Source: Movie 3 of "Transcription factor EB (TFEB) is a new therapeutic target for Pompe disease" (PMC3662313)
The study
Pompe disease is caused by loss of the lysosomal enzyme acid alpha-glucosidase (GAA), so glycogen accumulates in lysosomes, especially in muscle. The authors overexpress TFEB, a transcription factor that regulates lysosome formation and autophagy, in muscle cells and mice lacking GAA, and examine lysosomes and autophagy.

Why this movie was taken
It is one of the time-lapse recordings of live single fibres. Flexor digitorum brevis (foot) muscle of a 3-4 month-old GAA-/- mouse was electroporated with GFP-TFEB and mCherry-LAMP1 plasmids; fibres were isolated 4-6 days later and imaged by confocal microscopy. Green is GFP-TFEB and shows where TFEB is in the fibre; red is mCherry-LAMP1, which marks lysosomes. Single panel, 77 frames. The printed clock runs from 00:00 to 12:40, apparently hours:minutes, so about 10 min per frame. No scale bar is given.

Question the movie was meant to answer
How do the lysosomes, the distribution of TFEB and the outline of the fibre behave during hours of imaging?

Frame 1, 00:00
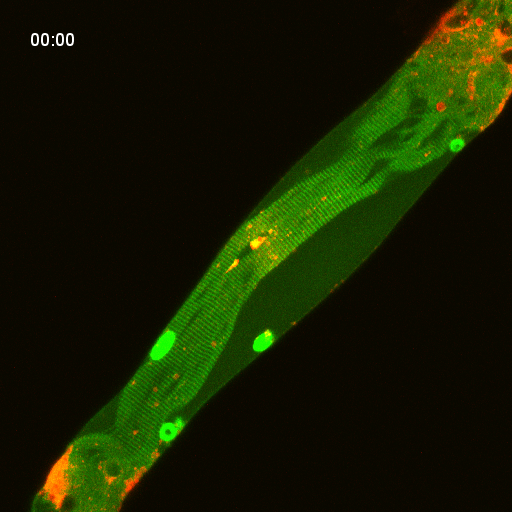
This is a single foot-muscle fibre: one long multinucleated cell in which sarcomeres fill the interior and nuclei lie beneath the sarcolemma. Without GAA, its lysosomes cannot digest glycogen, so they swell and, in Pompe muscle generally, autophagic debris collects in the fibre core. TFEB normally shuttles between cytoplasm, where mTORC1-dependent phosphorylation retains it, and nucleus, where it switches on lysosomal and autophagy genes. The experiment asks whether excess TFEB changes how these lysosomes behave over hours, and what becomes of the fibre.

TFEB is already strongly concentrated in several peripheral nuclei, two solid ovals and two ring-like profiles whose dark centres may be nucleoli, so its transcriptional programme is probably on. The rest is cytoplasmic, banded along the sarcomeres. LAMP1 marks scattered, mostly small lysosomes and a core cluster beside an elongated gap, possibly residual autophagic build-up. TFEB signal overlaps that cluster but hardly the equally bright LAMP1 masses at the upper end, which fits lysosomal recruitment better than channel bleed-through; autofluorescent debris could also contribute.

The fibre is already abnormal. The sarcolemma has separated from the striated core, which the authors' movie title calls membrane detachment, leaving smooth spaces with roughly 40% of the core's TFEB signal, so they probably hold myofibril-free cytoplasm. Both ends have lost striations, contain vacuoles and carry dense LAMP1 along their edges; hypercontraction or isolation damage could explain this as well as disease.

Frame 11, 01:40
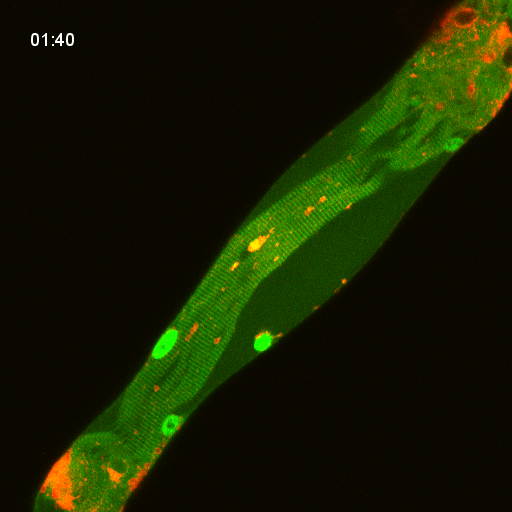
The fibre's lysosomes are slowly reorganising while its contractile core and outline hold steady; the persistent striations argue against fresh hypercontraction. Beside the solid peripheral nucleus, an elongated LAMP1 structure emerges faintly by about 00:30 and strengthens through 01:40, lying parallel to the myofibrils. Others become more distinct further along the core, while the central cluster grows more compact and its surrounding haze thins. Lysosomes are probably gathering, docking or fusing within the narrow lanes between myofibrils, though drift into focus could contribute. Small LAMP1 puncta have dotted the sarcolemma beside the large smooth space since 00:00 and change position between frames, so lysosomes already travel along the surface; by 01:40 LAMP1 also spreads along it from the cap on the isolated nucleus.

TFEB in the two ring-like nuclei fades, most clearly in the one near the damaged upper end, by far more than the cytoplasm does. Local export or loss of TFEB is possible, but so is a change in focal plane. The two solid nuclei still look full, but their signal is saturated, so a similar decline there would be hidden. LAMP1 alone cannot show whether glycogen is being cleared.

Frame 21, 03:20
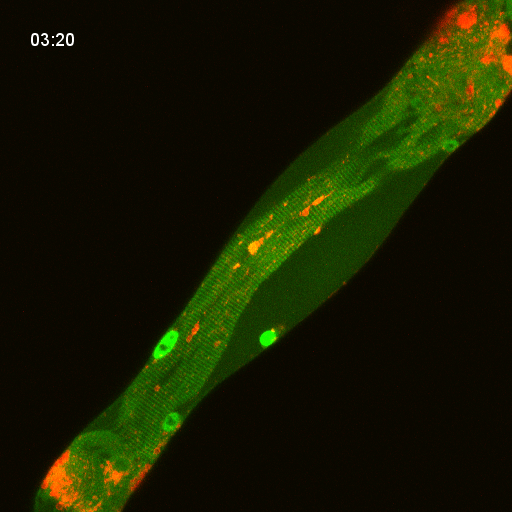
The fibre's lysosomes are mobile, and their behaviour differs by region. At the isolated nucleus beside the smooth space, the LAMP1 cap thickens until about 02:10, then disperses by 02:50, with only a trace back by 03:10. The nucleus stays bright throughout, so lysosomes probably left along microtubules or moved out of plane. In the core, two neighbouring lysosomes join into a streak by 02:00 and are a longer, lobed pair by 03:20. Fine LAMP1 puncta between the myofibrils brighten and enlarge more than they multiply, and form lengthwise rows, as expected where core microtubules run mainly lengthwise (PMC6759837). At 03:00 a LAMP1 body bulges from the core edge toward the large smooth space, and puncta appear on the opposite sarcolemma by 02:30.

The solid nucleus against the core reveals dark, probably nucleolar, holes from about 02:10, which declining TFEB or a focal shift could expose as its saturated signal eases. The lower ring-like nucleus keeps fading. At 03:20 TFEB signal drops about 7% in one step in core and spaces alike while LAMP1 does not, so that step is probably an imaging change.

At the damaged ends, LAMP1 masses become granular below, while a hollow profile above appears filled, through collapse or a different optical section. The outline and striations largely hold.

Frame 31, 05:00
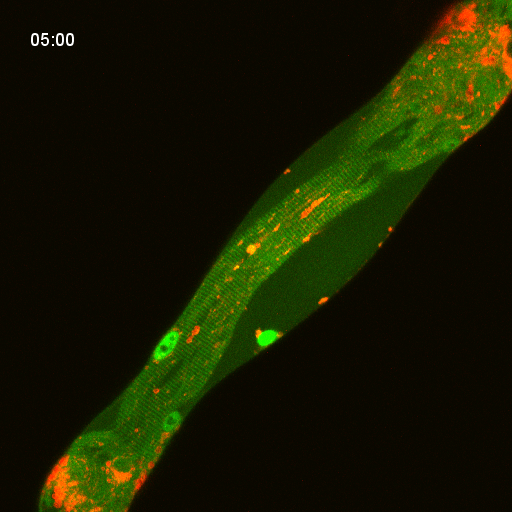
The fibre's surface lysosome traffic becomes more conspicuous. LAMP1 puncta on the sarcolemma bordering the large smooth space change position and spacing between frames, and by 04:40-05:00 one larger body sits there; puncta also recur on the opposite side. Nearly all hug the rim, where fast muscle fibres generally hold a grid of microtubules (PMC6759837), although at 03:40 a small punctum lies just inside the space near the core. LAMP1 returns to the isolated nucleus by 03:30, stays at one end with some thinning, and flanks both ends by 05:00, supporting repeated lysosome traffic over permanent loss, although focal shifts may contribute.

In the core, the lobed pair becomes a continuous spindle by 03:40 and stays so, consistent with fusion or tight docking. The central cluster shrinks further, while its neighbours form longitudinal rows, perhaps as lysosomes disperse from it.

The ring-like nucleus near the upper end flattens and fades almost to cytoplasmic TFEB levels, through export or defocus. The nucleus against the core also begins to dim measurably now that it is less saturated, while the isolated nucleus remains at the top of the detectable range. The striations persist in the middle of the fibre.

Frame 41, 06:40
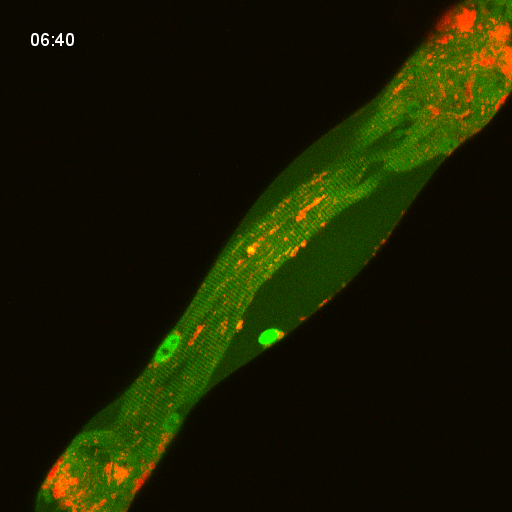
The fibre moves lysosomes across the smooth space as well as around it. A LAMP1 body beside the isolated nucleus at 05:00 lies free in the space at 05:20, with a fine LAMP1 thread leading back to the sarcolemma beside that nucleus, and a body sits at the core edge by 05:30, where a similar one remains through 06:40. It is probably one lysosome crossing quickly and then docking. At 06:20 a thin LAMP1 strand again runs from beside the nucleus toward this docked body, and it is gone by 06:30. Two short-lived strands on nearly the same line suggest a membrane tubule or stretched lysosome drawn along a track, so sparse microtubules or thin cytoplasmic strands probably span the space; 10-minute gaps leave the identity of each body uncertain.

Along the sarcolemma, larger LAMP1 bodies give way to strings of small puncta and, by 06:40, short streaks, while more lysosomes line the core edge and form longitudinal rows between myofibrils. Dispersal, fission or a focal shift could all contribute.

TFEB in the lower ring-like nucleus falls close to cytoplasmic levels and weakens in the nucleus against the core, but stays strong in the isolated one. The outline holds; striations persist but fade toward the upper end.

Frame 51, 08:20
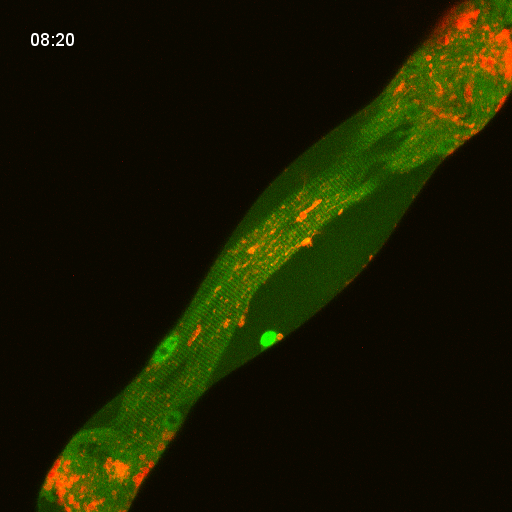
The fibre is now sending lysosomes out of its core into the smooth space on the opposite side. A LAMP1 body is at that core edge by 06:50, bulges outward through 07:50, and at 08:00 sits clear of the striations on a thin LAMP1 stalk; at 08:10 it is forked, with two limbs toward the core. By 08:20 only a faint blur and thread remain, so it has probably left the optical section rather than disappeared. Stalk and forked limbs fit membrane tubules drawn from a lysosome, or several lysosomes pulled along different tracks, probably by microtubule motors. Transport tracks or cytoplasmic strands therefore probably reach into both smooth spaces.

At the other core edge, neighbouring lysosomes gather into one rounded body by 07:10, which has pointed extensions by 08:20, consistent with docking or fusion and then tension or tubulation. A rounded LAMP1 body stays beside the isolated nucleus, unlike the earlier coming and going there.

That nucleus remains TFEB-rich but looks rounder, while the one against the core dims markedly, through TFEB loss or defocus; the general fading of cytoplasmic TFEB is too small to explain it. The outline holds, and striations persist mainly away from the upper end.

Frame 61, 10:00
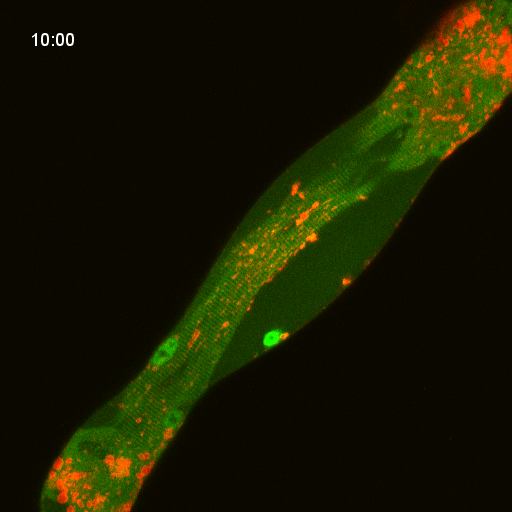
The fibre keeps lysosomes in the smooth space opposite the isolated nucleus. LAMP1 puncta lie there at 08:40, only blurred signal remains beside the core at 09:10-09:30, and a branched body stands sharply outside the striations at 09:40. It blurs again at 09:50, and by 10:00 it is sharp and more compact, with a second body between it and the core. This coming and going of sharpness means lysosomes linger there, moving above and below the optical section. The branching fits tubulation, or several lysosomes pulled along different tracks.

Along the opposite sarcolemma, LAMP1 streaks at 09:40 give way to one compact body by 10:00, while lysosomes lining the nearby core edge draw into a rounded cluster, consistent with clustering or fusion. At the damaged lower end, more discrete rounded LAMP1 bodies emerge from the masses.

The isolated nucleus keeps its docked lysosome and abundant TFEB, but now shows a dark, probably nucleolar hole, through reduced saturation or refocusing. The fibre's contractile core is changing too: toward the upper end, its striated part narrows by nearly a fifth and its banding weakens, through myofibril retraction or loss, or because a thinner part of the core has entered the section.

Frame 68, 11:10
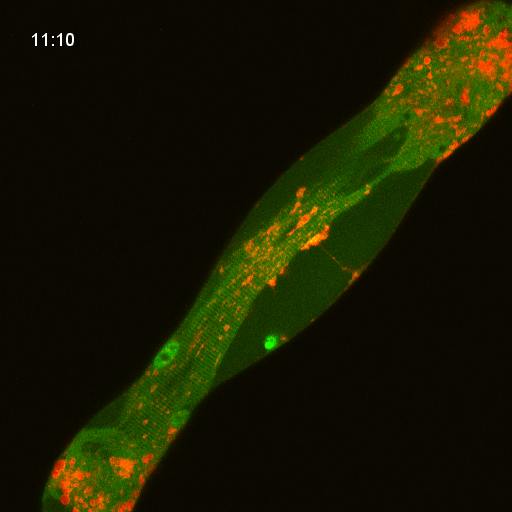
The fibre now shows its most direct evidence of a lysosomal route across the large smooth space. At 10:40 a LAMP1 body lies free inside it, trailing a thin thread to the sarcolemma, and is gone by 10:50. Its TFEB and LAMP1 signals sit side by side, perhaps because one lysosome moved between channel scans, or because these are two separate bodies. By 11:10 a fine, beaded LAMP1 strand runs from the core edge to a body at the sarcolemma, probably a membrane tubule drawn along microtubules or a cytoplasmic strand.

At that core edge, lysosomes gather into a large lobed mass from 10:40, with a second group further along, as if the core boundary were a docking site, and LAMP1 fills more of the core.

The contractile core now joins the damaged upper end, in this section, by only a narrow bridge along the large smooth space: from about 10:30 the adjoining gaps widen and banding there fades. Myofibrils may be retracting or breaking down, though a drifting optical section could produce part of this. Striations remain further down.

The isolated nucleus becomes smaller and irregular from 10:50, and its docked lysosome nearly disappears by 11:10; condensation or a focal shift could explain this. TFEB remains concentrated there, while the nucleus against the core is at its dimmest, around 10:50.

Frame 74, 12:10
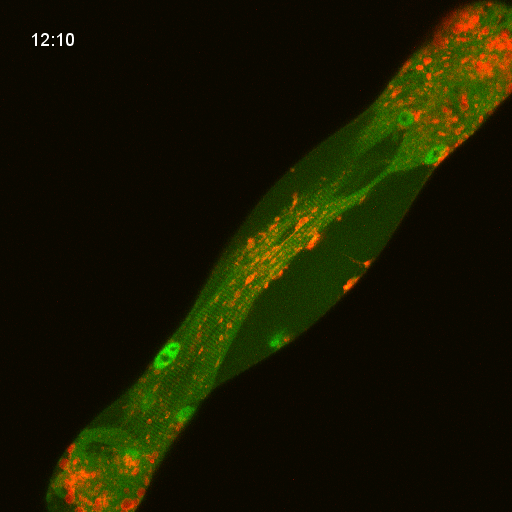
The fibre is now raising TFEB in several nuclei at once, beginning about 11:20-11:30. Two nuclei at the damaged upper end, marked at 11:10 only by dark, probably nucleolar, holes, gain TFEB around those holes: the one at the sarcolemma is clearly ring-like by 11:40, the deeper one by 12:10. The nucleus against the core and the lower ring-like nucleus brighten with them, and a previously unseen nucleus in the damaged lower end begins to show from 11:40. Because the holes were already in view, nuclear accumulation is more likely than refocusing alone, and the earlier fading may have included real export. Falling mTORC1 activity during prolonged culture could do this; TFEB cycles continuously and mTOR favours its export (PMC6098152), so slower export would look the same as faster import. The isolated nucleus blurs and dims sharply from 12:00 while the LAMP1 body beside it stays distinct, most simply by tilting or shifting out of the optical section.

LAMP1 strands recur across the large smooth space at 11:20, 11:30, 11:50, 12:00 and 12:10, though not always from the same point, suggesting repeated tubulation along more than one path. Lysosomes at the sarcolemma cluster and separate, while the core-edge mass becomes more compact. The outline persists; the core's narrow bridge to the upper end remains, and striations keep weakening.

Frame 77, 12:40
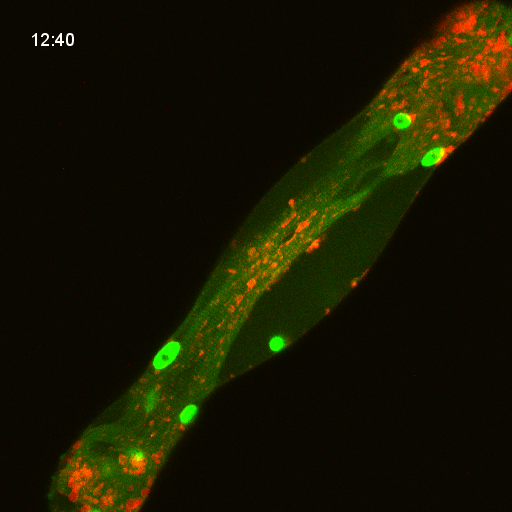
The fibre is now accumulating TFEB in at least seven nuclei almost together, with the steepest rise in the last 20 minutes. Both nuclei at the damaged upper end, the one against the core, the lower one and two more toward the damaged lower end all gain TFEB, and most nucleolar holes fill or shrink, probably through signal saturation. Meanwhile TFEB falls by about a tenth or more in the core cytoplasm and smooth spaces while LAMP1 brightness stays level, as expected if TFEB moves from cytoplasm into nuclei rather than being imaged more brightly. Nuclei this far apart probably answer a fibre-wide cue, such as falling mTORC1 activity or stress-activated calcineurin, neither of which is measured here. The authors' other fibres with GFP-TFEB, one of them autophagy-deficient, also fill their nuclei during imaging.

The isolated nucleus is bright again by 12:20, which fits return to the optical section; it ends smaller, round and uniformly bright, through condensation or a different section. Its docked lysosome fades.

The LAMP1 strand across the smooth space disappears by 12:20, and the sarcolemmal cluster shrinks as small puncta appear further along, consistent with dispersal. The fibre neither rounds up nor collapses, but banding is faint by 12:40, surviving best in the lower core. The core's bridge and gaps also change profile between 12:30 and 12:40, so the optical section shifted and part of the loss may be defocus.

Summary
This GAA-deficient muscle fibre combines mobile lysosomes with nuclei that lose and then regain TFEB. At 00:00 TFEB fills four peripheral nuclei, LAMP1 marks scattered lysosomes and a central cluster, and the sarcolemma has already detached from parts of the striated core. From the start small lysosomes dot and shift along the sarcolemma. By 03:20 lysosomes between myofibrils form elongated bodies, probably by docking or fusion within narrow lanes. From about 05:20 some lie in or cross the smooth spaces, often with fine LAMP1 threads. By 11:10 LAMP1 masses line the core edge and a beaded strand joins it to the sarcolemma. The ring-like nuclei lose TFEB from the first hour and the one against the core from about 03:00, to a minimum near 11:00; the isolated nucleus stays bright, although saturation hides any early decline. From about 11:20, and steeply after 12:10, TFEB fills at least seven nuclei while the cytoplasm dims, so it probably moves in from the cytoplasm.

The core narrows by roughly 10-20% along much of its length, thins to a bridge near the upper end (10:30-12:30), and its banding weakens from that end downward, nearly vanishing there by 12:40. Myofibril damage is likely, but the optical section also shifts, especially at 12:40.

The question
The movie answers this partly. It clearly shows lysosomes rearranging, gathering at the core edge and occupying the sarcolemma (03:20, 08:20, 11:10). TFEB changes from nuclear enrichment (00:00) to weaker, uneven enrichment (08:20, 11:10), then strong enrichment in at least seven nuclei (12:40). The outline changes modestly: the fibre neither rounds up nor collapses, but it widens by about 5-7% in the middle as the sarcolemma beside the large smooth space bows outward, mainly after 08:20. Single optical sections at 10-minute intervals cannot separate every movement from defocus. No lysosomal exocytosis or glycogen clearance is visible. In the authors' three fibres without added TFEB that were compared, the lysosome pattern keeps more of its arrangement over two hours (correlation 0.72-0.97) than here (0.57) or in two other TFEB fibres (0.64 and 0.69). This suggests TFEB mobilises lysosomes, but fibres and reporters differ and focus drift lowers the value, so this movie alone cannot establish it.

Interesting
1. Distant nuclei gain TFEB almost together (11:20-12:40), and two sibling TFEB fibres, one unable to carry out normal autophagy, do so too. A fibre-wide cue, such as mTORC1 inhibition, calcium-calcineurin signalling, or light or culture stress, could coordinate them, by faster import or slower export (export is mTOR-regulated, PMC6098152). I am confident of the rise, but not of its cause. Vary illumination, image calcium, inhibit calcineurin or sustain mTORC1 activity, using a nuclear marker and z-stacks.

2. LAMP1 strands recur in the smooth space: beside the isolated nucleus at 05:20 and 06:20, and spanning the space at 11:10 after a threaded body at 10:40. They could be lysosomal tubules drawn along microtubules, or membrane within cytoplasmic bridges. The strands are clear; their identity is uncertain. Label microtubules and the plasma membrane, image faster, and depolymerise microtubules.

3. The isolated nucleus stays TFEB-rich while others fade (08:20, 11:10) and ends smaller and rounder. Separation from the myofibrils might alter its TFEB import or retention, or the nucleus may be condensing, and its blurring at 12:00-12:10 shows it also moves in depth. Confidence is moderate for the difference and low for either cause. Photobleach TFEB to measure exchange, and follow DNA and nuclear-envelope markers in three dimensions.

